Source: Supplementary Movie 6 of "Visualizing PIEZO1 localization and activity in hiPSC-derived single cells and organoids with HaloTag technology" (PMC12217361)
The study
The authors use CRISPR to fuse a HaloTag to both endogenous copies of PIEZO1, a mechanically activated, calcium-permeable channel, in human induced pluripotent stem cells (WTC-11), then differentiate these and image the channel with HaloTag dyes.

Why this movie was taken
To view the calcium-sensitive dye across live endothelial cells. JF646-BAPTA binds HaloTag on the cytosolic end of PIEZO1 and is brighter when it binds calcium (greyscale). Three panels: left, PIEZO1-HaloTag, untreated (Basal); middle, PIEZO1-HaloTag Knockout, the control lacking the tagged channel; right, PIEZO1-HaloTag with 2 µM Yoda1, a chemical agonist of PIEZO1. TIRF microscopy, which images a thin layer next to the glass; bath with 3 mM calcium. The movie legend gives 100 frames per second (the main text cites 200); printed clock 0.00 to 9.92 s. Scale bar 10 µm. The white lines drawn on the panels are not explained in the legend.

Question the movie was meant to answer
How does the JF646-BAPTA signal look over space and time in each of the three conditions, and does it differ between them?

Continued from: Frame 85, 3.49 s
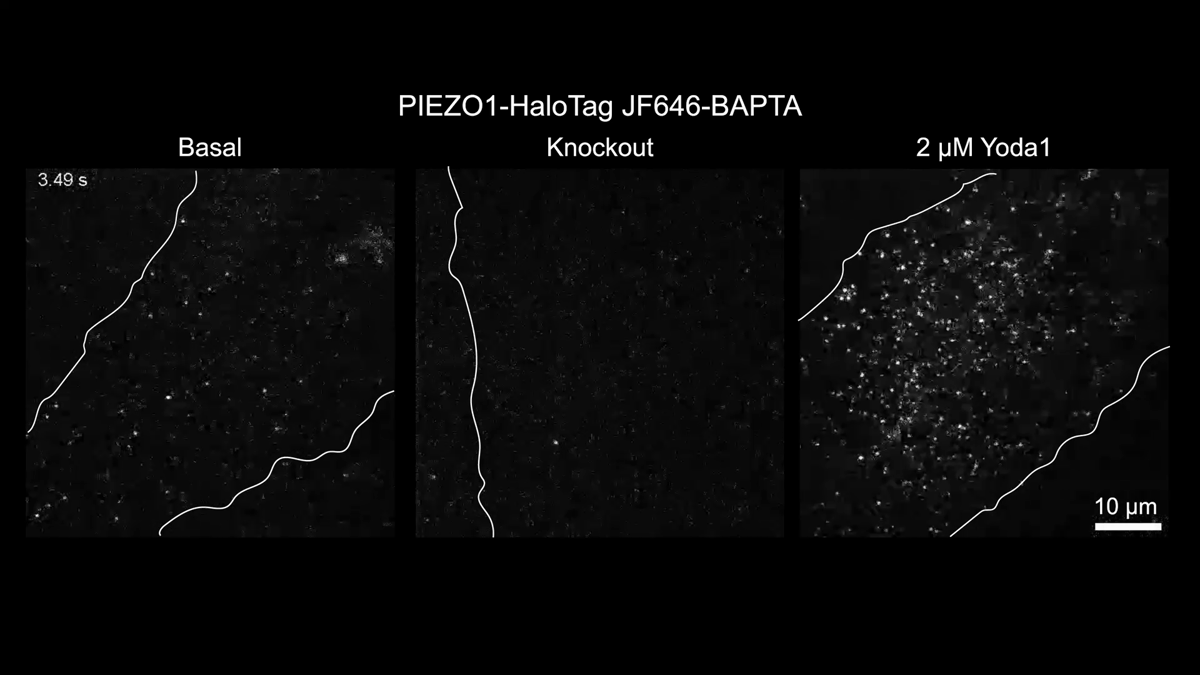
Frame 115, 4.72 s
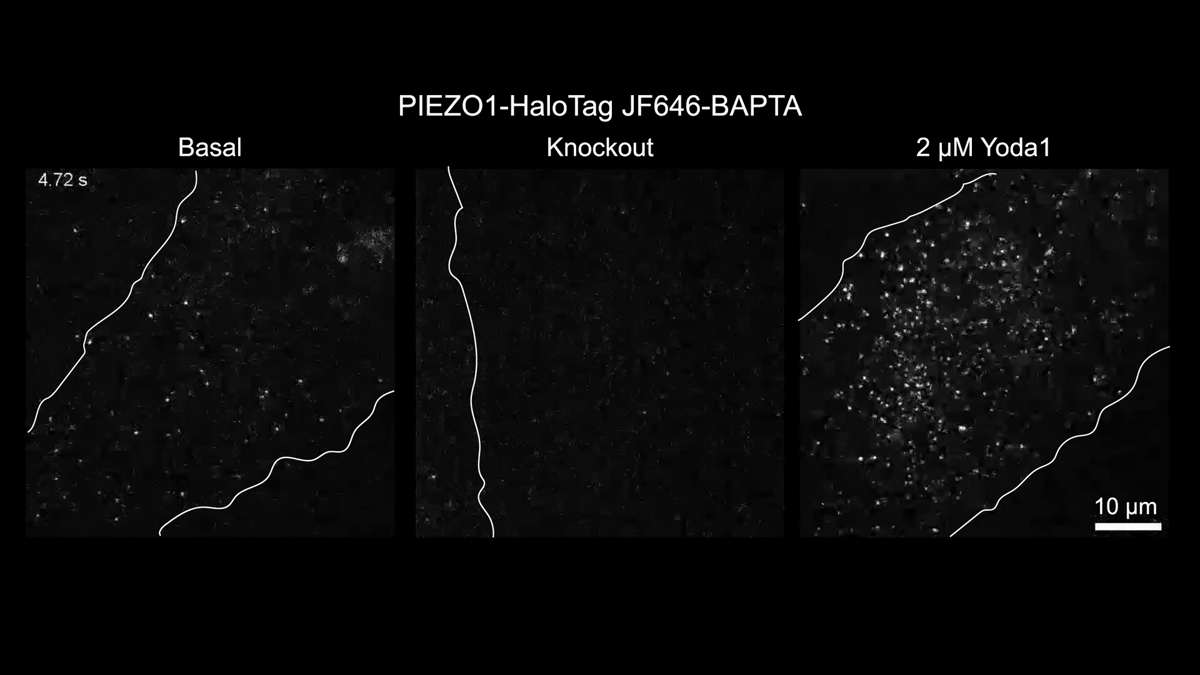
PIEZO1 activity in the Yoda1-treated cell is still sustained after another 1.2 s. The lower central group remains well populated at 3.89 and 4.72 s. The cluster by the cell edge also remains, though dimmer at the end, and two bright sites at the field's margins keep their places while many puncta around them change. This extends the picture of confined or fixed sources among channels that probably switch repeatedly or are replaced by others. The brightest puncta are slowly becoming fewer, but so are those of the untreated cell and the knockout, which points to bleaching.

In the untreated cell, activity stays sparse. The compact spot beside the diffuse patch stays lit throughout at nearly the same brightness, though its outline changes with compression, while the patch dims slowly. The steadiness of the spot supports a separate source, and contrasts with the single-step changes of several true puncta. The punctum that stepped down near 3.45 s stays at its lower level.

The knockout's bright spot at 3.49 s lasts about one frame. Other brief bright spots appear near 3.8 and 3.9 s and a fixed one stays lit beyond the drawn line, so background recurs but remains rare.

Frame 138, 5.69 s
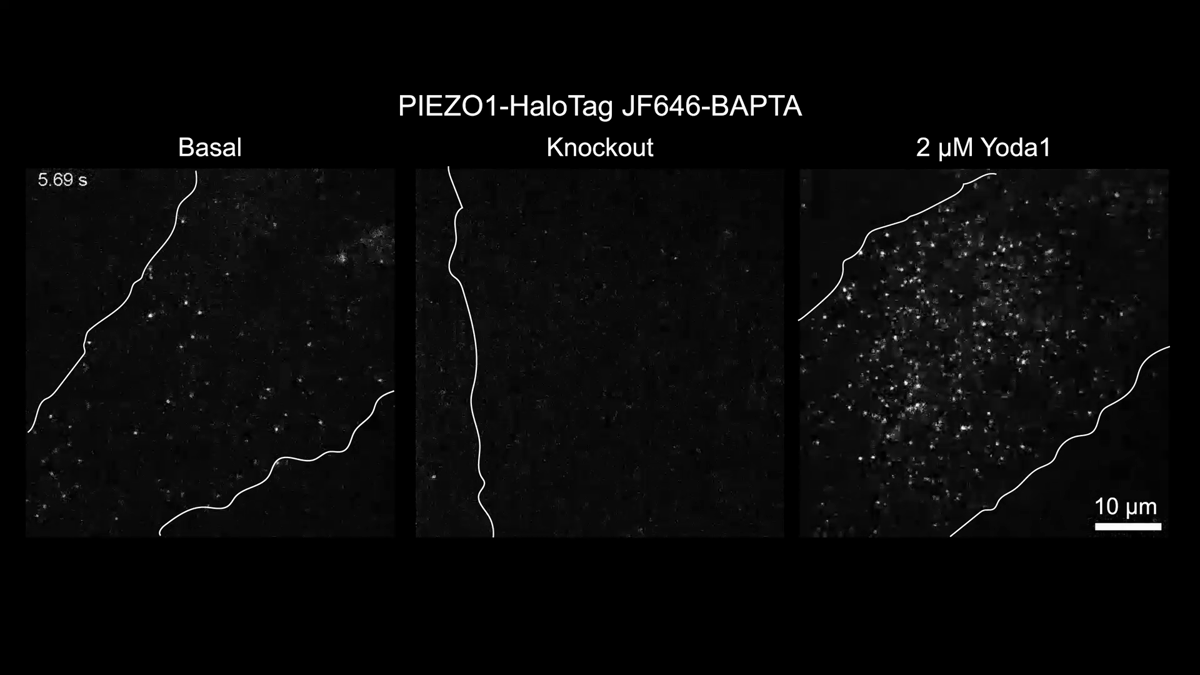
PIEZO1 in the Yoda1-treated cell remains broadly active for another 970 ms, with turnover at individual sites but no general shutdown. The two central groups still occupy the same regions, although the lower one holds fewer puncta and less haze at 5.69 s. Such low points have filled in before, so one is not evidence of desensitisation. The cluster by the cell edge persists, again suggesting a confined or fixed source.

In the untreated cell, the compact spot beside the diffuse patch stays lit without interruption, as it has from the start. A source this steady is unlikely to be a single gating or blinking channel; several dyes together, or a dye-bearing structure, fit better. Puncta near one edge persist, and overall activity stays sparse.

The knockout shows one isolated bright spot at 5.05 s, absent at 4.89 and 5.22 s, which flashes again at the same place near 5.4 s, while the fixed spot beyond the drawn line stays lit. Background therefore includes both repeated flashes and lasting sources, but stays rare.

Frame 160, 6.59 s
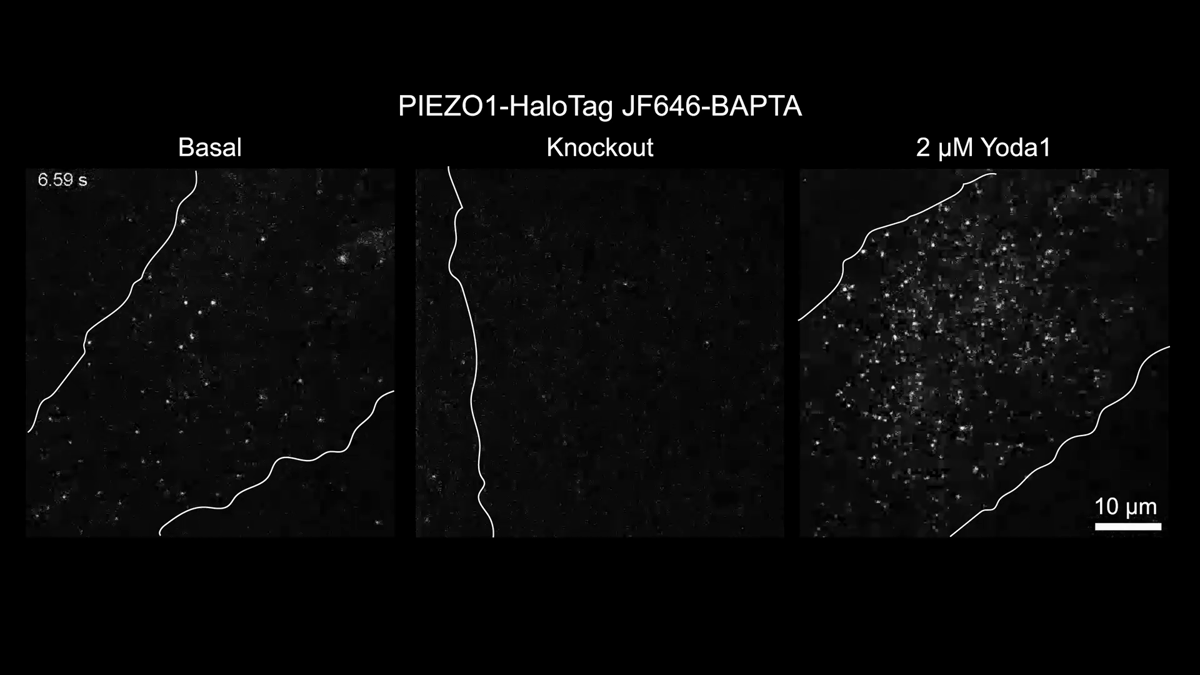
PIEZO1 activity in the Yoda1-treated cell continues for another 900 ms. The lower central group, sparse at 5.69 s, is well populated again by 5.85-5.99 s, so that low point was another fluctuation rather than lasting desensitisation. Individual puncta keep turning over, while the cluster by the cell edge persists. Dye across the cell does not brighten together, so bulk calcium is probably not climbing much; buffering and pumps may be balancing entry, though this signal is not a calibrated measure. The coarser haze at 6.59 s is probably compression.

In the untreated cell, a bright punctum near one edge drops within one frame at about 5.95 s to roughly a third of its brightness and stays there. Loss of two of three dyes, or a channel closing with all its dyes at the resting level, could each give this step. Two puncta deeper in remain and gain a bright neighbour, so basal signal renews without growing overall. The spot beside the diffuse patch stays visible.

The knockout shows one spot from about 6.0 to 6.5 s and another from about 6.25 s that is still present at the end, besides the fixed spot that has been lit almost without a break since the start. Background is rare but not always brief.

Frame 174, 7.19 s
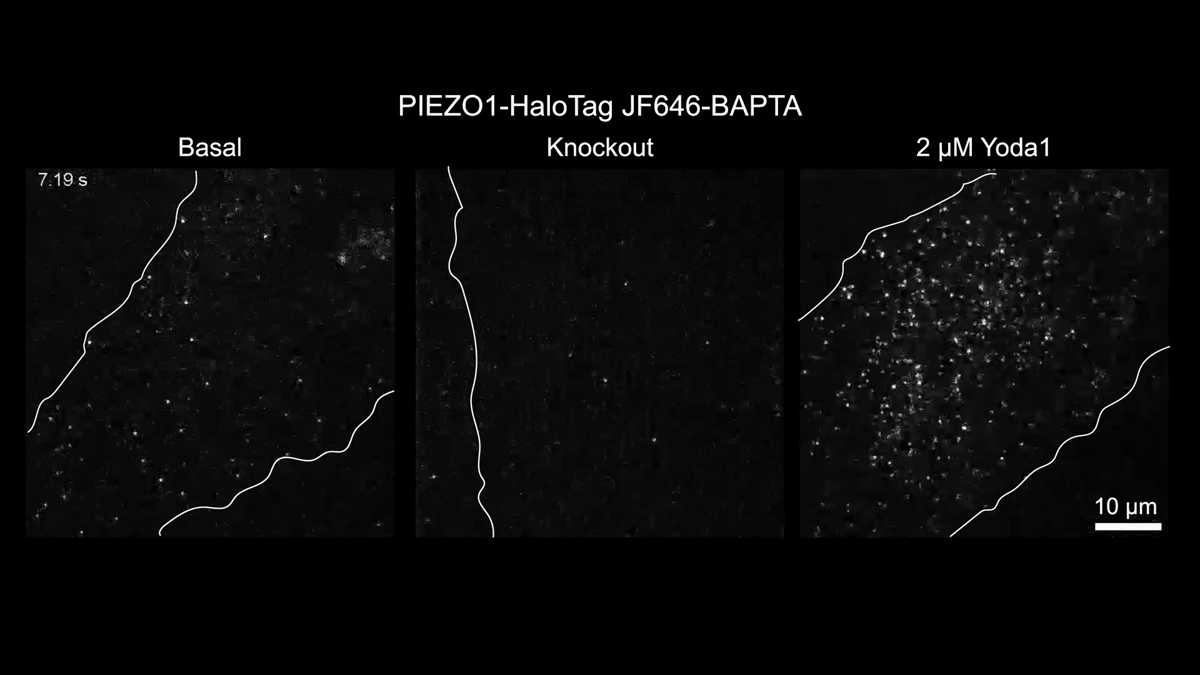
PIEZO1 activity in the Yoda1-treated cell continues for another 600 ms. Puncta across the central field keep turning over, while a bright site at its lower margin and the cluster by the cell edge persist. The field still gives way to sparse membrane on one side. At diffusion rates measured in other cells, channels would typically spread only one or two micrometres over the 7 s so far, so this roughly 10-µm-scale pattern could last without anchoring. It may reflect channel density or membrane-glass distance rather than local differences in gating.

In the untreated cell, some puncta visibly move: one has crept about 1.4 µm along a cell edge since the start, and another, which appeared toward the upper edge at about 6.6 s, wanders by a few tenths of a micrometre. Mobile and immobile PIEZO1 are known to coexist (PMC12820997), and this wandering is what membrane channels should do. The deeper group loses a member at the end: that punctum goes dark within one frame, leaving one clear neighbour. Full darkness in one step suggests bleaching or blinking more than closure, which should leave the resting glow.

The knockout shows a spot from 6.99 to 7.19 s and a few others, still far below the Yoda1 level. Its lasting spots do not move.

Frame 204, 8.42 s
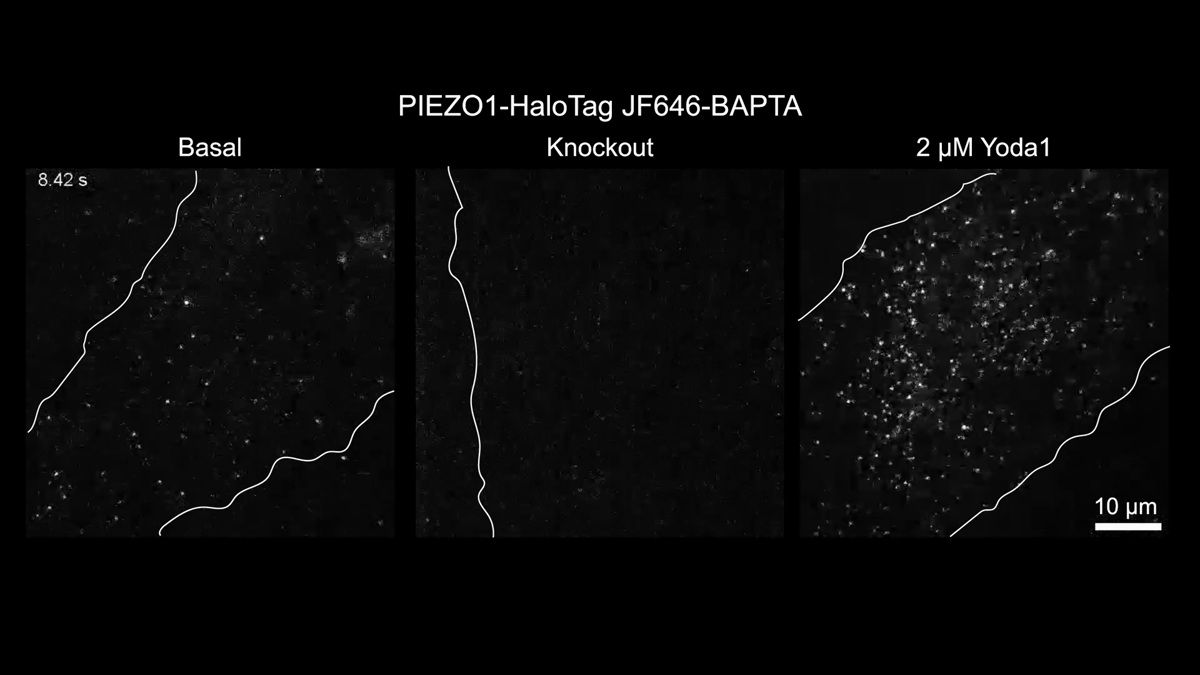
PIEZO1 in the Yoda1-treated cell keeps up its activity past 8 s. Puncta within the dense field still turn over, many in well under a second. The gap between the two central groups is slightly emptier at 8.22 and 8.42 s, but within its usual range, so chance turnover explains it better than channels inactivating together.

A bright site at the field's lower margin and the cluster by the cell edge hold their places throughout. The marginal site has been lit since the start of the recording; in over 8 s a freely diffusing channel would typically move more than a micrometre, so it is probably confined or a fixed dye source.

In the untreated cell, a deeper punctum persists, and the wandering one toward the upper edge stays bright, without overall activity rising. A steady punctum by one edge, lit since the start, goes completely dark within one frame near 7.8 s and does not return here, as expected of bleaching or a long dark state of its dye.

The knockout's longest-lived spot, beyond the drawn line, also vanishes in one step just after 7.2 s. Dye alone can therefore end that way. The other spots at 7.19 s are almost all gone by 7.39 s and are not sustained by replacement, leaving the knockout nearly empty.

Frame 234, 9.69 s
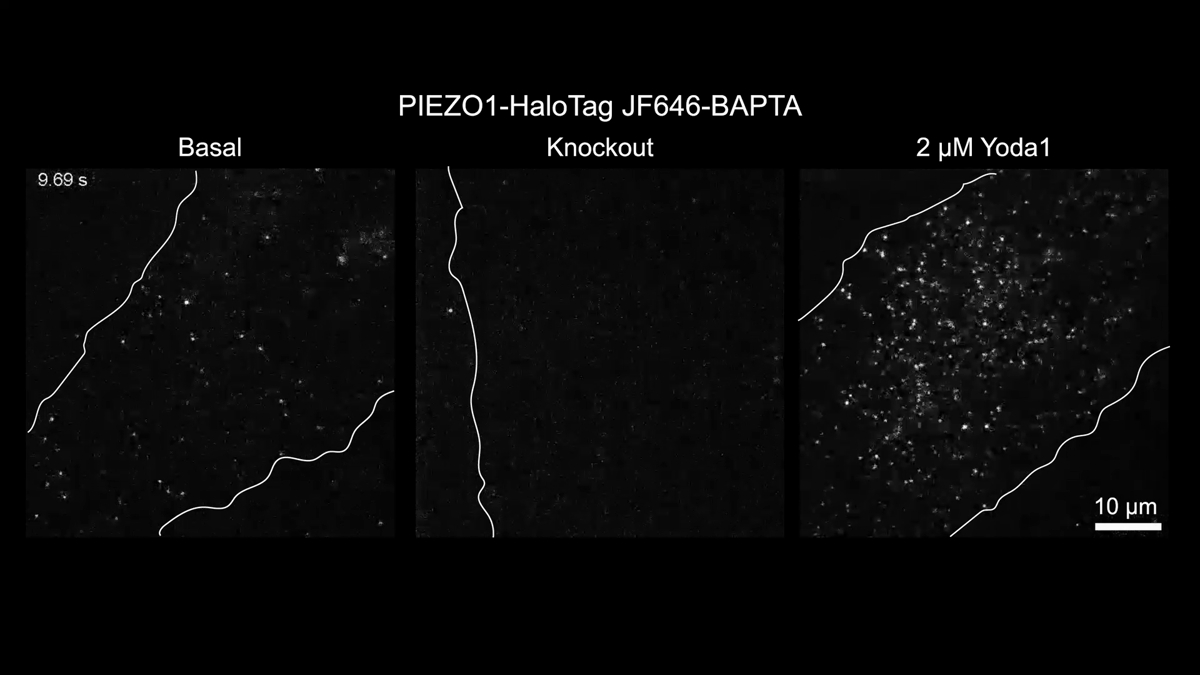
PIEZO1 in the Yoda1-treated cell is still broadly active near the end of the recording, so the agonist's effect lasts nearly 10 s without abrupt shutdown. Bright puncta have become about a third fewer since the first second, but the untreated cell has lost a similar share and the knockout an even larger one, so dye bleaching explains this better than desensitisation. The two central groups and the gap between them fluctuate within their earlier range. The cluster by the cell edge persists, dimmer than before, and the bright site at the field's lower margin has held its place for the whole recording, strengthening the case for confinement or a fixed dye source.

In the untreated cell, one deeper punctum stays bright throughout, while another near an edge more than doubles in brightness at about 9.05 s and drops partway back after 9.49 s. It was lit before and after, so two or more dyes, or channels, probably share that site. Basal signal remains sparse.

The knockout shows single spots at 8.65, 9.05 and 9.69 s, each in a different place. The sustained difference in puncta number, rather than any single flicker, is therefore the best evidence for PIEZO1-dependent signal and its enhancement by Yoda1.

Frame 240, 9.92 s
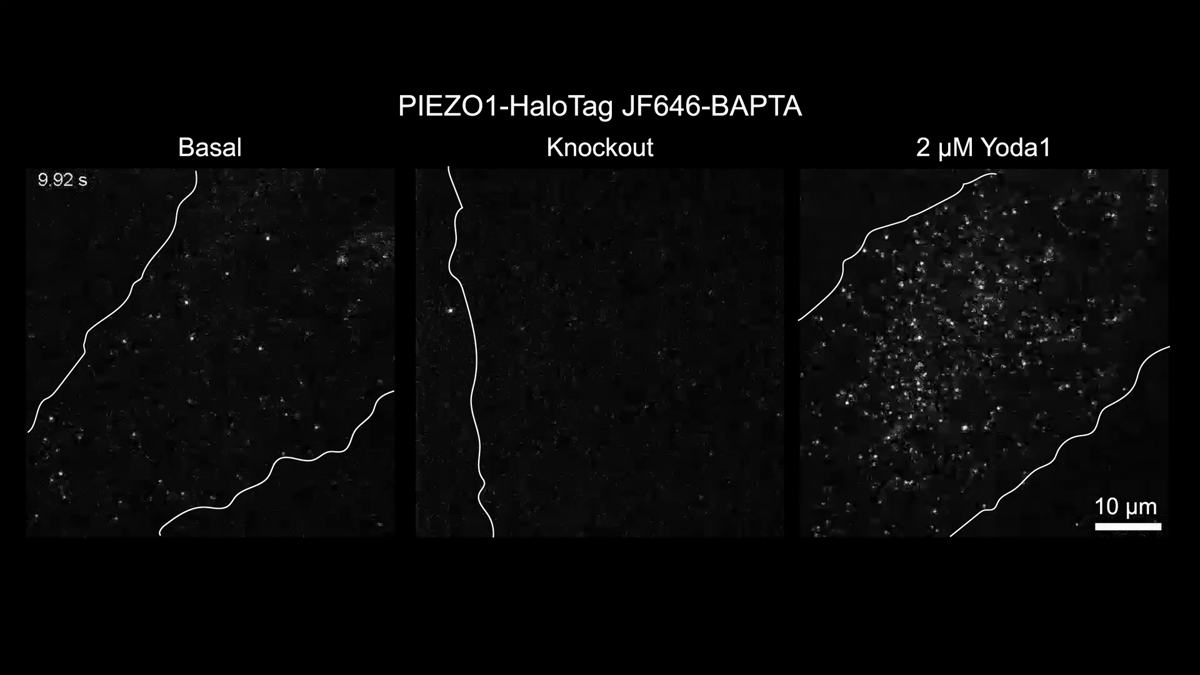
PIEZO1 in the Yoda1-treated cell ends the recording widely active, with individual sites still switching but somewhat fewer bright puncta than at the start. Over these last 230 ms many puncta in the central field change brightness, the lower group fills in again, and the bright site at the field's lower margin holds its place. The decline is slow and shared with the untreated cell and the knockout. Bleaching is thus the likeliest cause, and desensitisation of Yoda1-treated channels, if any, is small over 10 s.

In the untreated cell, the deeper punctum persists but dims slightly, while the wandering one toward the upper edge stays visible, so basal signal remains sparse. The knockout's spot beside the drawn line, present at 9.69 s, weakens and is bright again at 9.92 s, so background can recur at one place.

Overall, the signal depends largely on tagged PIEZO1: puncta density in the knockout is close to that on bare glass beside the untreated cell, while the Yoda1-treated cell has about five times the density of the untreated one. Its puncta are not clearly brighter or longer lasting than basal ones, so what differs is mainly how many are lit. Each panel shows one field, however, so differences in channel number or membrane-glass contact could contribute to the size of the Yoda1 effect.

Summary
PIEZO1 is a trimeric, tension-gated channel that admits calcium into endothelial cells. JF646-BAPTA, held at its cytosolic end, should brighten in the concentrated calcium near an open pore. Yoda1 favours opening. The Yoda1-treated cell is already densely active at 0.00 s, so the agonist probably acted before recording. Its broad central field lasts to 9.92 s while individual puncta turn over, many in well under a second. Local groups fluctuate (for example 5.69-5.99 s) without lasting shutdown. Bright puncta become about a third fewer over 10 s, but the untreated cell loses a similar share and the knockout more, so bleaching is likelier than desensitisation. The untreated cell keeps sparse puncta, some brief, some lasting seconds, some drifting in the membrane. The knockout shows only scattered spots, mostly faint or brief, though one lasts 7 s. Independent switching explains the flicker, but whether channels or dyes switch is open: JF646-BAPTA itself blinks on this timescale (PMC13192893).

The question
The movie clearly shows a difference. Yoda1 gives about 12 puncta per 100 µm² of cell, densest centrally; the untreated cell about 2.4; the knockout about 0.3, close to bare glass. Frames at 0.00, 0.59, 2.59, 6.59 and 9.92 s all show this ranking. In time, however, Yoda1 and basal puncta behave alike: about half are still in place after 0.25 s and about 40% after 1 s, with similar brightness. Yoda1 thus mainly raises how many are lit. The movie does not show that flicker is channel gating, because a knockout spot also switches on and off at one place (0.4-0.55 and 1.65-1.8 s), and puncta often go fully dark in one frame. With one field per condition and no calcium-insensitive label, it cannot separate higher channel activity from more channels or closer membrane-glass contact, nor measure Yoda1's effect across cells.

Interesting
First, puncta differ in mobility. Many lasting untreated puncta wander by over 0.2 µm, one drifting 1.4 µm along an edge, while lasting knockout spots never move. Others stay put, such as the Yoda1 cell's lower-margin site, lit for the whole recording. These could be confined channels, perhaps at adhesions, or fixed dye. The movement is fairly certain, the cause of immobility is not. Test by tracking with paxillin and a calcium-insensitive HaloTag dye.

Second, steps. Untreated puncta fall to a third of their brightness near 5.95 s, or to nothing near 7.2 and 7.8 s, within one frame. Partial steps fit lost dyes or closure to a resting glow; full darkness favours bleaching or blinking. The steps are clear, the cause uncertain. Test by comparing blinking in permeabilised cells at saturating calcium, and by blocking the channel.

Third, no wave or cell-wide brightening of a fifth or more is apparent despite sustained activity. Buffering and pumps may limit bulk calcium, or the dye may report it poorly. I am fairly sure of the absence, less of the reason. Test with a spectrally separate cytosolic calcium indicator, recording before and during Yoda1 addition.

